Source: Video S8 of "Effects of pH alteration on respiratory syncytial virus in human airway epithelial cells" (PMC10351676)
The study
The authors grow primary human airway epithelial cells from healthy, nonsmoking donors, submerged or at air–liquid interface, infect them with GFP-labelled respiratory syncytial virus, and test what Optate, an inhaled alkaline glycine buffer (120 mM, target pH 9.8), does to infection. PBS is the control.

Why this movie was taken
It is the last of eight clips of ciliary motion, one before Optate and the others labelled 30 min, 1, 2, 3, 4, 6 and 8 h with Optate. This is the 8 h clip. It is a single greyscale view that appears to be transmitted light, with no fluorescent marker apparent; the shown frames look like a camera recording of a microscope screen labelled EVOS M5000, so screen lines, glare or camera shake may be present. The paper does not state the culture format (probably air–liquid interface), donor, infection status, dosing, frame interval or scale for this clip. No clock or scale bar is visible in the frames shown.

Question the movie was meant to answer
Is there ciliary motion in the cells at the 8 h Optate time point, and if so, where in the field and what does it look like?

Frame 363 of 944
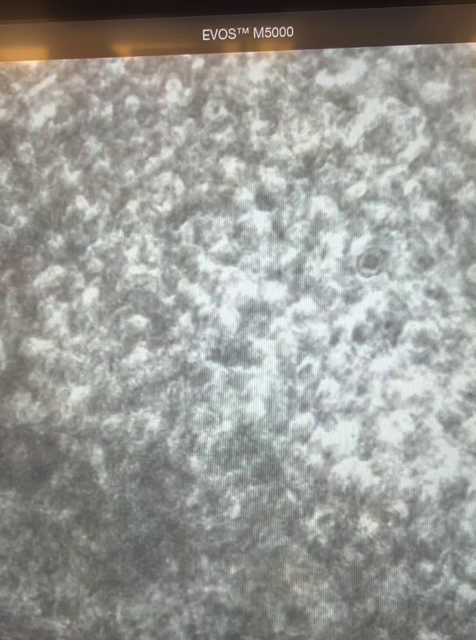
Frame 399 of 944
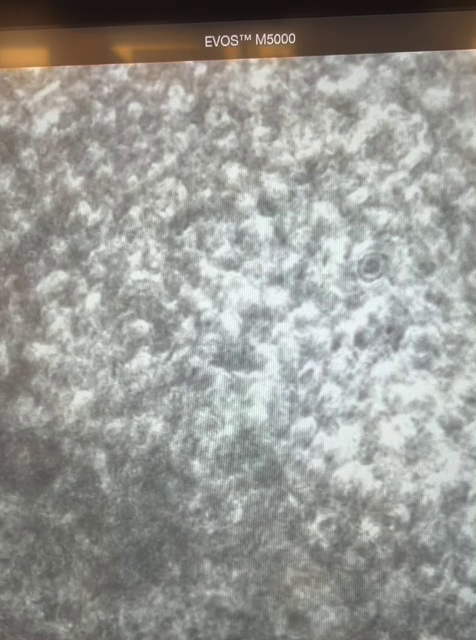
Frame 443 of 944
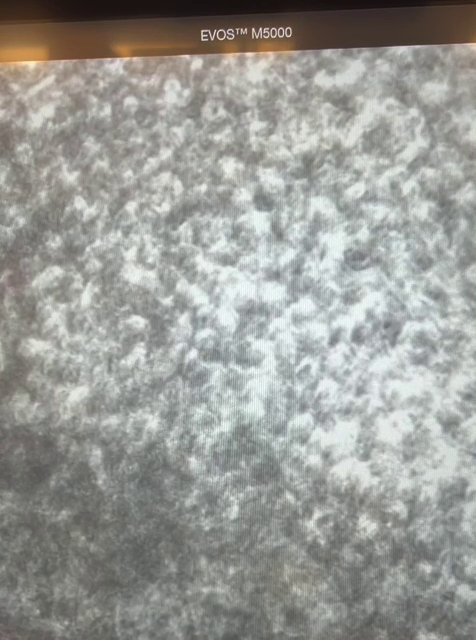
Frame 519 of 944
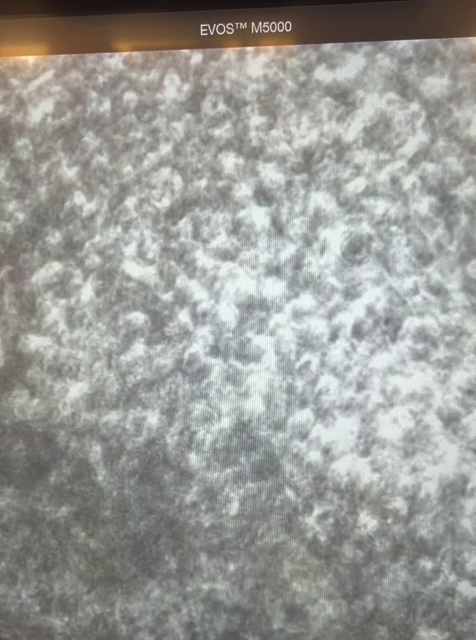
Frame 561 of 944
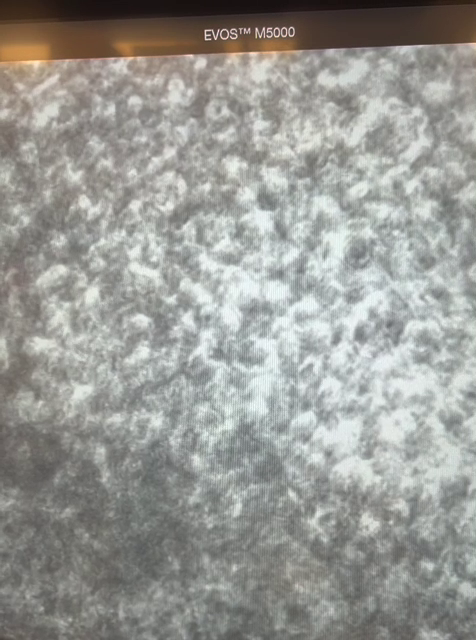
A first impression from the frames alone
The surface layer reverses as a unit while the far ciliary patch keeps its rhythm. Seen (notes): after a near stall, the clump and the particle slide back together by more than one ringed-body width. The ringed body shifts about half its width the same way over fixed cells. The far patch keeps cycling about every eight to nine frames. Established: airway cilia do not normally reverse their stroke. Inference: recoil of stretched mucus, meniscus or thermal flow, or a distant mucus attachment letting go could carry the layer backward. Backward slips would lower net clearance even where beating looks normal. A smaller joint backslip near frames 270-303 suggests this recurs.

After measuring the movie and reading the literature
Airway surface debris slides backward while cilia beat
In one clip of human airway cells, three loose objects that had been drifting or held one way all slid backward for about 90 video frames and later returned forward, while the one clearly rhythmic patch of cilia kept beating at its usual rate.

Airway cilia normally push surface material one way. In this clip, labelled 8 h of Optate, loose material rides over fixed cells: a lumpy clump, a small dark particle and a ringed body that stays near one spot. After locking the movie to the cells, all three of these objects are seen to move backward, once strongly and once weakly: two events in one movie. Clump and particle slip back near frames 265-300, advance, turn at about 390 and travel backward until about 490-510, then move forward to the end. The particle goes back 62 px at about 0.77 px per frame, against roughly 0.27 in forward travel. The ringed body shifts about 20 px and later returns.

The stage is not to blame. The microscope label drifts smoothly against the cells and cell sharpness is constant; a camera jiggle near onset is removed by registration. The one clearly rhythmic ciliary patch keeps a period of 8.4-8.9 frames throughout, though its fast power is at the low end of its range. Two other patches give no clean answer, and stroke direction could not be measured.

'As a unit' is only partly right. Objects start within about ten to twenty frames of each other but move in different directions; the clump turns and lags, and a second dark dot comes back early. In the large event the ring follows the particle's position (r=0.99) and not its speed (r=-0.17). That fits a partly linked mucus layer, and also a ring drifting with the liquid on a slack leash. Linkage fails in forward travel, where ring and particle are decoupled and clump and particle speeds are uncorrelated. Exponential and constant-speed curves fit the backward path equally well. So the apical layer reversed; whether by recoil (0.42) or liquid flow (0.38) is untested.

No other movie repeats it: none of four testable, with a fifth not registrable and two unopened. With no matched vehicle, Optate cannot be blamed.

The paper does not report this. Its supplement says only that ciliary beating was unchanged, which says nothing about transport. Backward recoil of mucus is described in cystic fibrosis pigs, where strands held at gland openings stretch and snap back, also ex vivo; an alkaline buffer reduced it. What remains new is the setting, cultured cells from healthy donors. It is a real case of a known kind of motion with its force undetermined. Tracking beads at several depths in sealed, level dishes would separate recoil from flow.

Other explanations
1. Camera shake, stage bump, focus change: very unlikely, 0.02. Motion is measured against fixed cells; the EVOS label drifts steadily against tissue with no step at 390-490; sharpness is flat. Against this rejection: the hand-held camera did move about 5 px at 391-411, near onset, but similar jiggles occur elsewhere and registration removes them. A touch to the dish that moved liquid but not cells is not excluded.
2. Bulk flow in the apical liquid (meniscus, thermal, tilt, handling): not excluded, 0.38. For: near-uniform speed, objects starting together, differing directions as in an eddy, apical Optate present up to 8 h. Against: ring follows position closely in the large event, which a leash could also explain.
3. Ciliary drive reversing or stopping locally: 0.1. The left patch keeps its rate and amplitude, but stroke direction and cilia under the material were not measured. An upper-left patch has irregular fast activity, high at about 120-200 and 600-680 (17-29 times control) and lower during stall and reversal (3-8). It is also low (4-5) at 760-940 when forward transport is fast, so it does not explain the drive.
4. Optate effect: not testable, 0.05; one clip, no matched vehicle, donor not given.

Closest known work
PMC9060506 (opened at passages), nearest: in CF pigs, microdisks carried forward abruptly recoil, in 71% of pigs after saline; ex vivo strands suddenly retract faster than the forward flow; TCEP largely stops it. Same: forward transport interrupted by faster backward motion. Differs: gland-anchored CF strands in pig trachea. Left as new: two backward slips in one clip of human culture from healthy donors, with regular beating in one patch; recoil itself is not shown here.
PMC9453173 (opened at passages): alkaline tromethamine reduces such recoils in CF pigs. Differs: a reduction, CF, in vivo.
PMC8620232 (opened at passages): goblet-cell mucus threads gather into assemblies that collect particles on pig trachea; no reversal in the passages read.
PMC13345036 (one passage): strand tethering delays large particles.
PMC4975472, PMC13635642, PMC10661087, PMC5596833: abstracts only.

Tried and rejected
Minimum tracking of the clump head locked onto background residue, so kymograph and rear edge were used; the right edge is contaminated too. Whole-clump lag correlation under-reads displacement. Phase-map test of stroke direction could not tell forward from reversed. Exponential against ramp could not separate recoil from flow. Upper-left patch as driver rejected. A check returned nothing and a check failed; redone. Only alternate frames were decoded, so periods under four frames would alias; frame rate and scale are unknown.

